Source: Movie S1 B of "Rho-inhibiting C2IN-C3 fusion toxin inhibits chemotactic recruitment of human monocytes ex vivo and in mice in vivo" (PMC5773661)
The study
The authors test what C2IN-C3lim, a recombinant fusion toxin that enzymatically modifies the GTPase Rho, does to monocytes and macrophages in culture, to primary human monocytes ex vivo, and in mice after blunt chest trauma.

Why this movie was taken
It is the treated half of a pair; part A shows untreated cells. Primary monocytes from healthy donors were incubated with C2IN-C3lim (2 µg/mL) for 1 h, then loaded into the left chamber of a glass chip at 37 °C. The right chamber was loaded with the chemoattractant fMLP (100 nM). Seven microchannels, 5 × 5 µm wide and 100 µm long, run horizontally between the chambers. Bright-field, 20× objective, one picture every 5 s; printed clock 0:10 to 54:00 (min:sec). Scale bar 50 µm. Numbers and coloured marks are overlaid on cells, apparently from the software cell tracking; the colours are not explained.

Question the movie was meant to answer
How do treated monocytes behave on the open surface of the left chamber and at the microchannels, compared with untreated cells?

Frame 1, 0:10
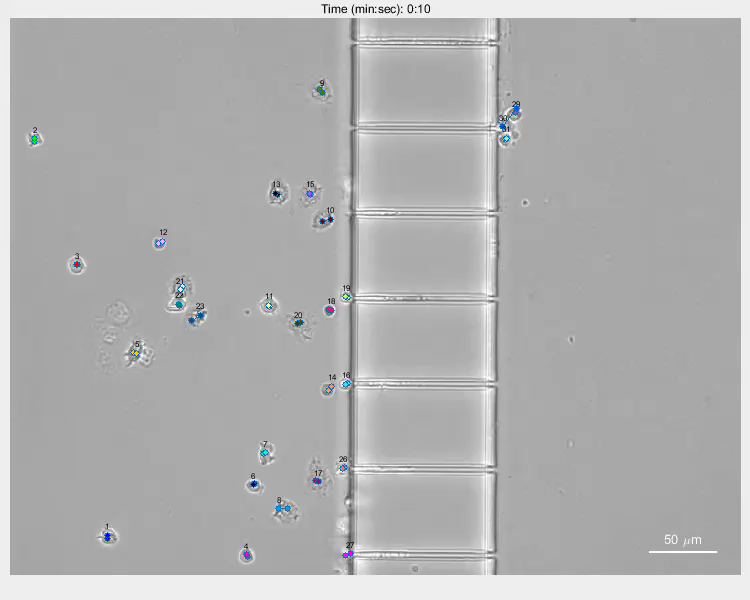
Primary human monocytes, already exposed to the Rho-modifying toxin for an hour, are resting on glass beside seven channels that lead to fMLP. In untreated leukocytes, formyl-peptide receptors sense this bacterial-type peptide as it diffuses out of the channels. Through Gi signalling they drive Rac- and Cdc42-dependent actin protrusion at the front, while Rho, acting through ROCK and myosin II, contracts the rear and helps release its adhesions. C3-type enzymes ADP-ribosylate Rho and hold it inactive, so the experiment asks whether cells can still polarize, retract their tails and squeeze through 5 µm channels, about half the width of a rounded cell here.

The population starts out mixed. Many cells are compact and bright-edged (1, 3, 4, 11, 18), probably weakly spread, whereas others (8, 17, 20) lie flatter with ragged margins, suggesting adhesion and protrusion. Cells 16, 19, 26 and 27 already sit at channel mouths. Channel-wide granular strands without numbers lie in the first part of the channels beside 10, 19, 26 and 27, reaching some 35–45 µm in; they are probably monocytes squeezed to channel width, though debris cannot be excluded from one frame. Cells 29–31 are on the chemoattractant side beside a channel exit; how they got there is unknown. The faint, flat, unnumbered bodies near cell 5 could be very thinly spread or dying cells. One frame cannot show motility or separate toxin effects from normal donor variation.

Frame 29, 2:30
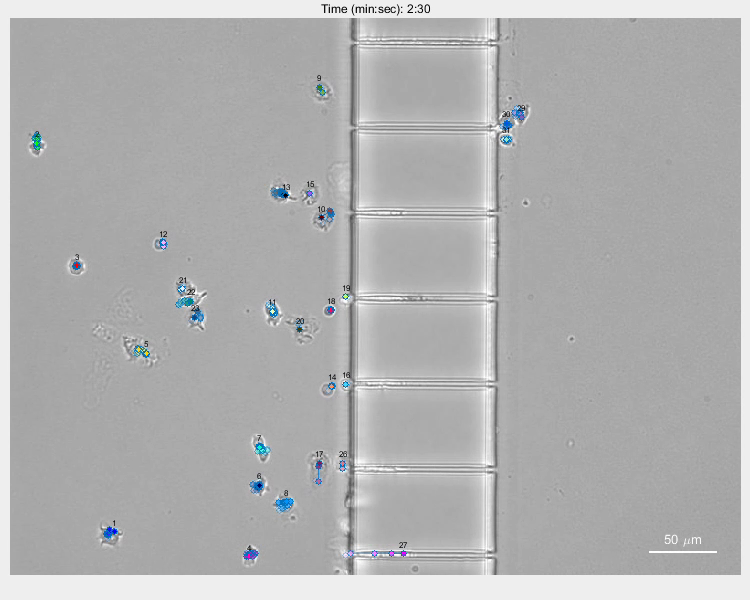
Many treated monocytes are remodelling their edges without travelling, so actin protrusion still works at this stage. Cell 2 lengthens, cell 1 grows ragged projections, and cells 13 and 22 hold out narrow processes while their bodies stay within about a cell diameter of where they began. This fits Rac/Cdc42-driven protrusion with too little Rho-ROCK contraction to coordinate the rear, but untreated cells may also probe before they polarize. Cell 17's apparent jump lies within its own thin outline, so it reports tracking, not migration.

The flat bodies near cell 5 change outline and spread, and another thin sheet emerges at the channel wall near cell 15. That favours living, very thinly spread cells over the dying ones I considered earlier.

Cells 16, 19 and 26 stay at their channel mouths, and 3 and 18 remain compact. Inside the channels the granular strands are moving: those beside 19 and 26 shift toward fMLP by several micrometres, which marks them as living, squeezed monocytes. Track 27 hops about 40 µm along a strand that already lay in its channel; the strand's own tip advances only about 5 µm, so the hops report tracking along a process rather than a fast entry.

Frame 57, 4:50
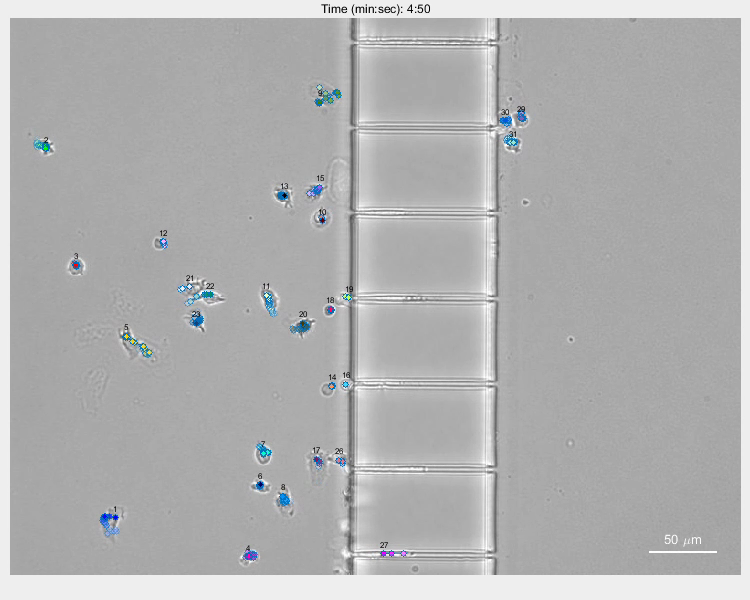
Several treated monocytes have now gone from probing in place to short-range crawling, so they can still polarize and shift their bodies, but on the open surface they share no direction. Cell 22 stretches and advances about 15 µm toward the channels, while cell 5 draws out into a narrow body and heads about as far away from them. Cells 1 and 11 elongate and creep roughly parallel to the channel wall. This looks more like random motility than chemotaxis, though the fMLP gradient may not yet reach these cells.

Confinement gives a direction that the open surface does not: the squeezed, unnumbered monocytes beside 19 and 26 slide on toward fMLP, the latter's front gaining roughly 15–20 µm. Track 27 falls back about 15 µm, but the tip of the process inside its channel stays some 45 µm deep, so the cell has not withdrawn.

Cell 20 gathers its ragged sheets into a denser body and cell 13 withdraws its long process, so retraction is not abolished. Residual Rho activity or actin turnover could account for that. Cell 17 still keeps a faint sheet behind its body, as slow rear release would predict. Cells 3, 12, 14, 16 and 18 barely change.

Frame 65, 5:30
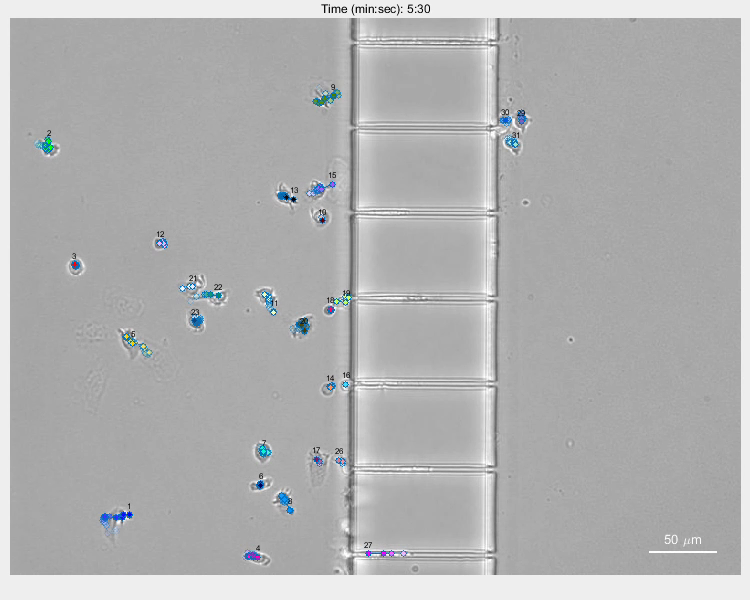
Individual treated monocytes can still couple a protrusion to movement of the body, at least over short distances. Cell 22 first holds a long process toward the channels, then its body moves up into it and rounds, with a net gain of about 6 µm. Cell 1 turns from its earlier course and pushes its front about 10 µm toward the channels, leaving a faint trailing sheet, which suggests front advance outpacing rear release. Cell 23 takes back its pointed process and rounds up. These retractions argue against complete loss of contractility, although actin disassembly and membrane tension could do the same with little Rho activity.

Two advances toward the channels do not establish chemotaxis: cell 4 lengthens mainly along the channel side without clear travel, and cells 3, 14, 16 and 18 stay compact. The sudden hops of tracks 8, 11, 15 and 19 lack matching body movement, so they probably reflect tracking.

In the channels, the squeezed monocyte beside 26 keeps its front moving toward fMLP at several micrometres per minute. Track 27 falls back again while the process it follows still reaches about 45 µm into its channel.

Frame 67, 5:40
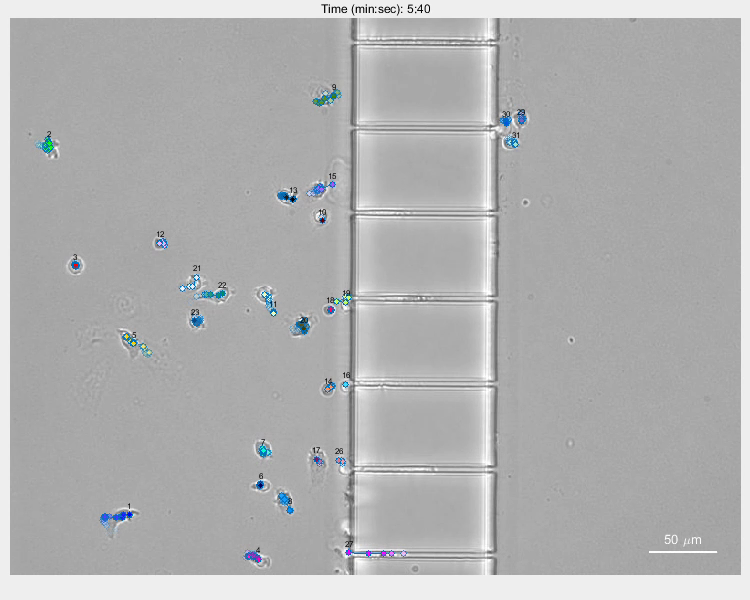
Nearly all motile monocytes change shape between these two pictures, more than in almost any other ten-second step, while compact cells 3, 12, 14 and 18 stay put. The channel walls change focus at the same moment, so recording probably paused here for longer than the clock says, and no speed should be read from this step.

What changes is edge remodelling rather than travel. The flat cells near 5 redraw their outlines most, cell 1 keeps its trailing sheet and pushes its front further, 20 reshapes its ragged margin, and 22 stays near where it was with a slightly more advanced body. Cell 15 keeps its distance from the thin sheet at the channel wall. Track 21 hops about 8 µm, but largely onto a part of the cell already visible at 5:30, so I do not count it as migration.

Track 27 drops to its channel mouth, yet granular cytoplasm remains inside the channel behind it, so the track has left the process rather than the cell having left the channel. The squeezed, unnumbered monocytes beside 19 and 26 hold their places in the channels, displaced only slightly toward fMLP.

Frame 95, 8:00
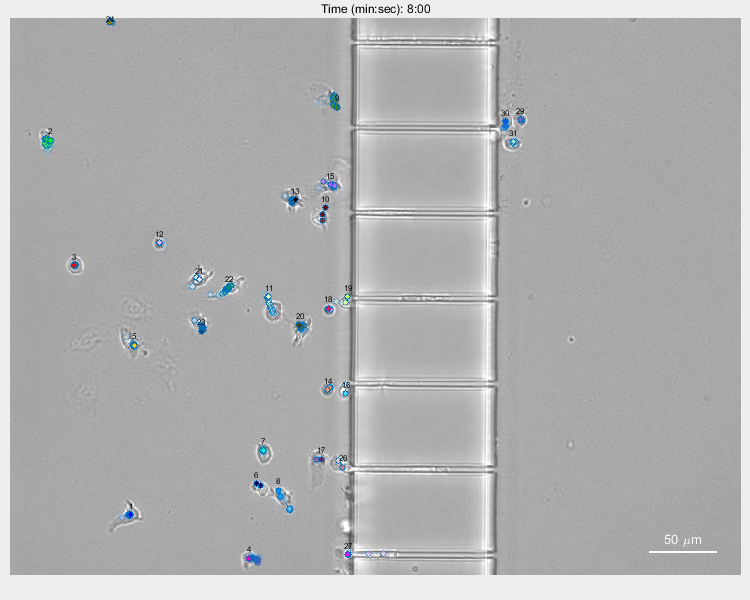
Treated monocytes move faster and straighter inside the channels than on the open surface. The squeezed, unnumbered cells beside 19 and 26 slide toward fMLP at about 5 µm/min, front and rear together in the one beside 19, whose rear has now left the mouth by some 35 µm. A squeezed cell can therefore still drag its rear along, by residual Rho-ROCK contraction or by pushing from the front; fluid pressure along the channel could also help. Beside 27 the opposite happens: the process shortens from about 45 to 32 µm as its cell pulls back.

On the surface the movers gain only about 5–12 µm in over two minutes, with no common direction. Cell 11's body slides parallel to the channel wall and gathers at one end, although its track hops to the opposite end. Cell 22 swings its process to a new angle and creeps toward the channels. Cell 20 keeps replacing its projections around a nearly stationary body, as if several fronts compete.

Cell 1 still holds its tail, now narrower, which fits slow rear release. Cell 9's dense body lies nearer the wall with a thin sheet trailing behind, and cell 15's body shifts wallward. The flat cells near cell 5 keep reshaping their margins.

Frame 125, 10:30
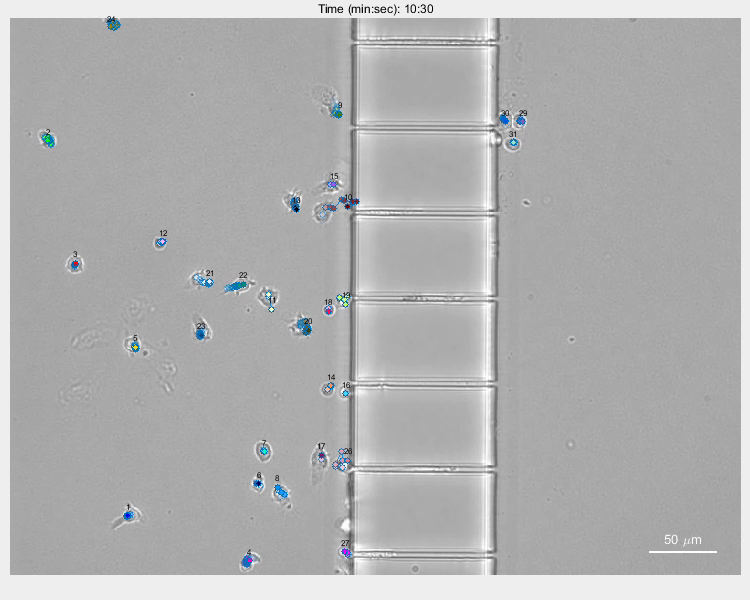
The treated monocytes on the surface can still repolarize, but they do not sustain a direction. Cell 11, whose body had gathered at the end lying further along the channel wall, pulls back toward its opposite end after about 9:10, shifting some 10 µm and growing short ragged projections. Cell 5 retracts its elongated body and rounds up, while cell 20 loses its trailing fringe and puts out new projections elsewhere. Retraction therefore continues, driven by residual Rho-ROCK activity or by actin disassembly and membrane tension.

Cell 22 gains about 8 µm toward the channels. Cell 9's dense body creeps a similar distance along the wall, leaving its thin sheet broadly spread behind it, and cells 1 and 17 also keep their tails, consistent with slow rear release.

The squeezed monocytes in the channels keep to one direction: both fronts beside 19 and 26 gain about 10 µm and now lie roughly three quarters of the way to fMLP. The process beside 27 holds at about 30 µm. Track 10 runs to the wall near a channel mouth, but that cell's thin body stays behind, so this is not migration. A small rounded body stands out at the channel exit beside 31; it could be a bleb, debris or part of a cell.

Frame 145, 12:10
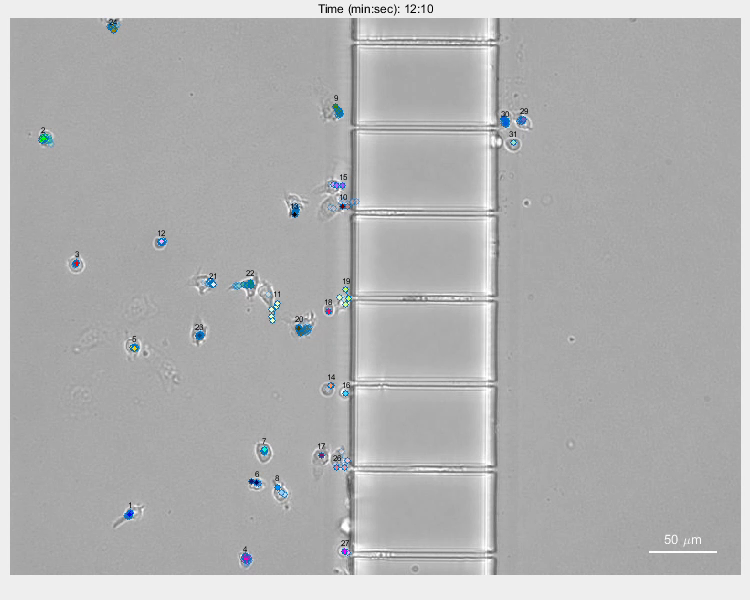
Rear release is slow in these treated monocytes but not blocked. Cell 9 draws in most of its broad trailing sheet within about a minute, while its dense body hardly moves, and cell 17's tail also shortens. Residual Rho-ROCK contraction could do this, as could adhesion turnover with membrane tension. Cell 1, in contrast, keeps its tail while extending new projections at its opposite end, so front and rear still look poorly coupled there.

Cell 22 makes the clearest advance on the surface, about 6 µm toward the channels, and by 12:10 it has shortened into a denser body with ragged projections beside cell 11. Cell 11 lengthens again along the channel wall; contact between the two is possible but not resolved. Cell 13 fans out projections from one side while its body shifts a few micrometres the other way, cell 2 edges away from the channels, and cell 4 rounds up. Directions remain mixed.

In the channels, the squeezed monocyte beside 19 still brings its rear along, now past the halfway point, with its front some 15 µm from the exit; the one beside 26 advances about 5 µm. Cells 3, 12, 14, 16 and 18 stay compact, and no further surface cell visibly enters.

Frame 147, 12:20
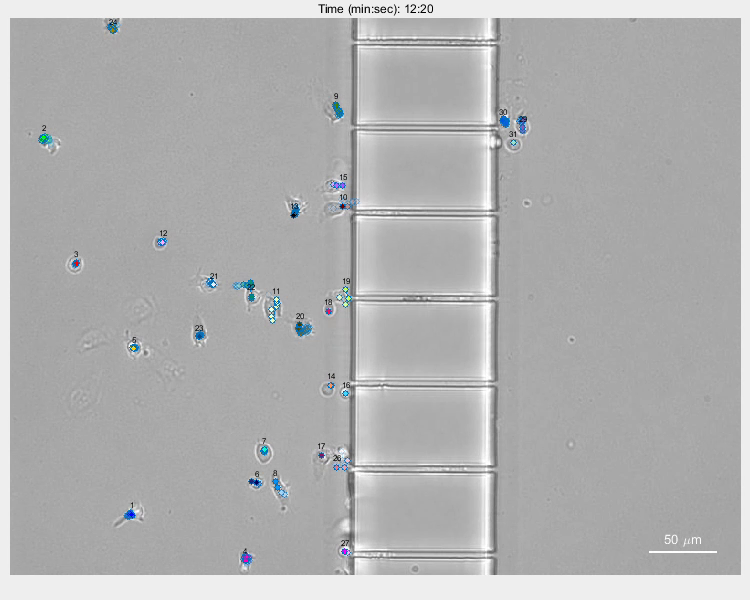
Almost every motile treated monocyte has a new shape in this single clock step, while the compact cells do not, and the channel walls change focus at the same moment. The recording therefore probably paused for longer than the ten seconds shown. Cells in the channels give a rough measure: at their earlier pace the displacement corresponds to a gap of the order of a minute or less.

Within that unknown gap the cells bring their bodies along with retracting protrusions, but not toward fMLP. Cell 11's body, stretched close to 22 at 12:10, now sits roughly 15 µm further along the channel wall, with its former leading end filled out. Cell 22 loses its ragged sideways projections, rounds and shifts about 10 µm the same way, parallel to the wall. Cell 20 has drawn in most of its bright fringe, cell 8 elongates, and cell 2 pushes out a ragged process. Retraction is thus possible, through residual Rho-ROCK tension or adhesion loss, but its speed cannot be judged here.

Cells 1 and 17 keep tails. The squeezed monocytes beside 19 and 26 lie slightly further along their channels, and 26's body presses a short process into the mouth behind the second of them.

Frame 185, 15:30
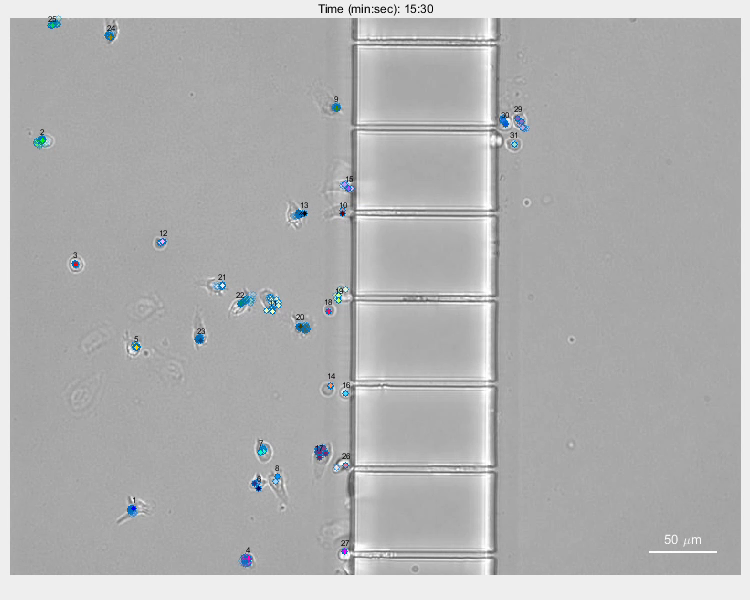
The treated monocytes keep extending and gathering membrane, but on the surface this remodelling produces little travel. Cell 22 stretches away from the channels and shifts about 7 µm, undoing part of its earlier advance. Cell 11 shortens from an elongated form into a broad, ragged one. Cells 13 and 21 edge toward the channels by only a few micrometres.

Cell 23 draws out a long process parallel to the wall while its body barely moves, and cell 17's tail lengthens again. Cell 1 keeps its tail and branches at the opposite end. Actin protrusion evidently continues, and weak Rho-ROCK tension probably leaves no stable rear. Cell 9 re-spreads a thin sheet away from the wall, so what I called its trailing rear may be a lamella that cycles.

The squeezed monocytes near the ends of their channels are slowing: the one beside 19 has its front within about 10 µm of the exit but its rear gains only some 4 µm, and the front beside 26 gains about 10 µm. Cell 26 itself pushes a granular process 10–15 µm into the mouth and draws it back repeatedly, while its body stays outside. Cell 10 tapers toward its mouth. Cell 15 and an unnumbered cell beside 27 spread along the wall; 3, 12, 14, 16 and 18 stay compact.

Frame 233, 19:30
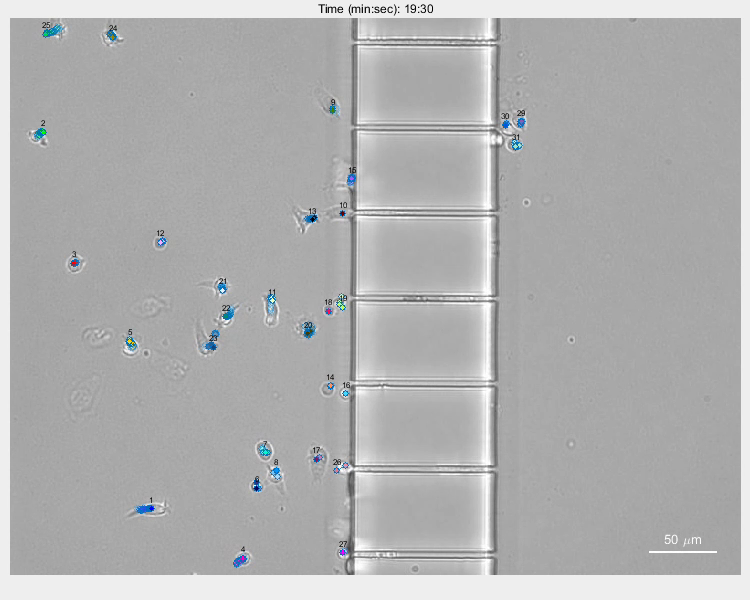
Some treated monocytes can turn several competing protrusions into a single front, so polarity is impaired at most, not lost. Cell 1, branched at 15:30, straightens into a spindle whose front advances about 12 µm toward the channels. Its rear follows over a shorter distance, which revises my picture of a fixed tail, although front advance still outpaces release, as weak Rho-ROCK contraction would predict.

Direction remains mixed on the surface. Cell 22 crawls about 14 µm away from the channels, extending its retreat and drawing in its long body. Cell 13 creeps about 8 µm toward them with a fan-like rear, while 11 lengthens parallel to the wall with little net travel. Cell 23 gathers its body and shifts a few micrometres; its track's brief hop toward 22 has no clear body movement behind it.

Two flat cells near 5 contract into denser bodies around 17:30 and then re-spread, strong evidence that they are alive. In the channel beside 19 the squeezed monocyte's front reaches the exit at about 17–18 min, yet the cell does not emerge and its rear creeps at only about 1 µm/min. Cell 10 narrows to a point in its mouth, and 26 keeps probing its own without its body entering; 3, 12, 14, 16 and 18 stay compact.

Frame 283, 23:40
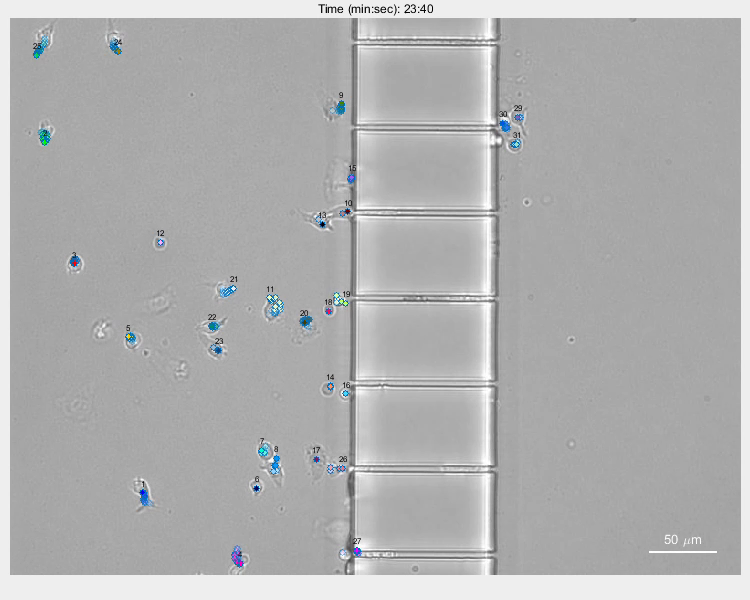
Treated monocytes can dismantle one front and build another within minutes, so polarity forms but does not hold. Cell 1, whose single front I described at 19:30, draws in both ends of its spindle by 20:50, branches, and ends up lying parallel to the channel wall. Weak Rho-ROCK tension could leave its rear too unstable to keep that axis, though spontaneous turning in a shallow fMLP gradient could look the same.

Directions stay mixed. Cell 13 creeps another 8 µm toward the channels, trailing a long tail; cell 22 continues about 13 µm obliquely away from them; 24 and 25 move roughly along the wall. Cell 9 gathers much of its sheet as its body nears the wall, and two flat cells near 5 contract again, so shape-changing contraction persists.

The squeezed monocyte beside 26 now also has its front at the exit, and its rear still creeps forward at about 1–2 µm/min; like the one beside 19, it does not come out. Behind it, cell 26 flattens at the mouth and keeps a short process inside. Track 27 hops onto the process within its channel while the rounded body stays outside. Cells 3, 12, 14, 16 and 18 barely change.

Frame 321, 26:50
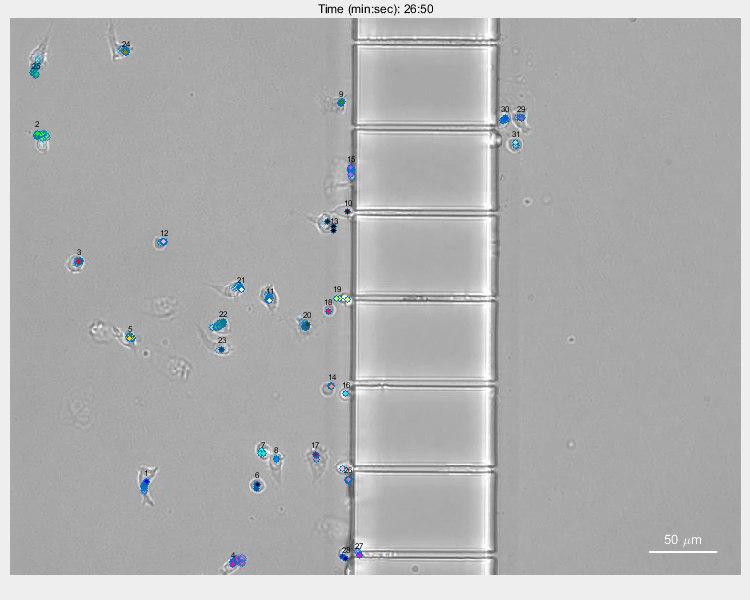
Treated monocytes can still clear a stretched rear quickly, though not reliably. Cell 11 stays elongated until about 25:10, then draws its trailing end into a compact body at the opposite end within about a minute. Cell 13 also pulls in much of its long tail near the channel mouth. Residual Rho-ROCK contraction could do this, as could adhesion loss with membrane tension.

Other rears lag. Cell 25 crawls about 15 µm along the wall direction and 24 about 7 µm toward the channels, both trailing long tails. Cell 1 shifts about 10 µm parallel to the wall, with processes at both ends. Cell 23 holds a curved process beside 22 while its body stays put. These mixed directions still argue against strong chemotaxis.

Cell 5 extends toward a flat neighbour, which contracts and then re-spreads; contact is possible. Cell 10 shortens onto its channel mouth with its tip drawn into the opening, continuous with granular material inside. The squeezed monocytes beside 19 and 26 stay at their exits, their rears gaining only a few micrometres. The rounded body outside 27's channel is now tracked separately as 28, so 27 marks the process inside the mouth. Track 26 moves along the wall without its cell.

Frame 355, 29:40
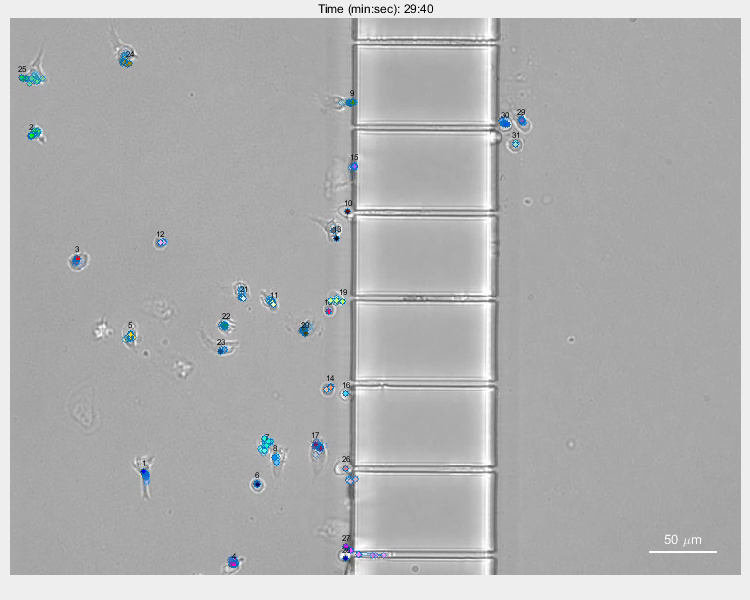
Treated monocytes are contracting and repositioning their bodies at several sites, so tension is still being generated, yet travel stays short and undirected. Cell 10 gathers its stretched body into a rounded one seated on its channel mouth, with only a tapered tip inside: it commits to the opening but the bulk of the cell does not follow. The two flat cells near 5 draw in again to small, ragged bodies, and cell 5 gives up its extension toward one of them and rounds. Residual Rho-ROCK activity could drive this, as could adhesion loss with membrane tension.

Cell 7, compact until about 28:10, extends away from 8 within the next 40 s, so a rounded cell here can switch to protrusion. Cells 1 and 17 each shift about 5–7 µm parallel to the wall; 1's rear follows its forked front, while 17 keeps its tail. Cell 25 broadens its front and 24 creeps along the wall direction, both with long tails; 2 moves away from the channels.

Cell 9 stretches against the wall between channel mouths, so it is not entering. Track 27 hops along the roughly 30 µm process in its channel and back. The squeezed monocytes beside 19 and 26 are stalled at their exits. Cells 12, 14 and 16 stay compact.

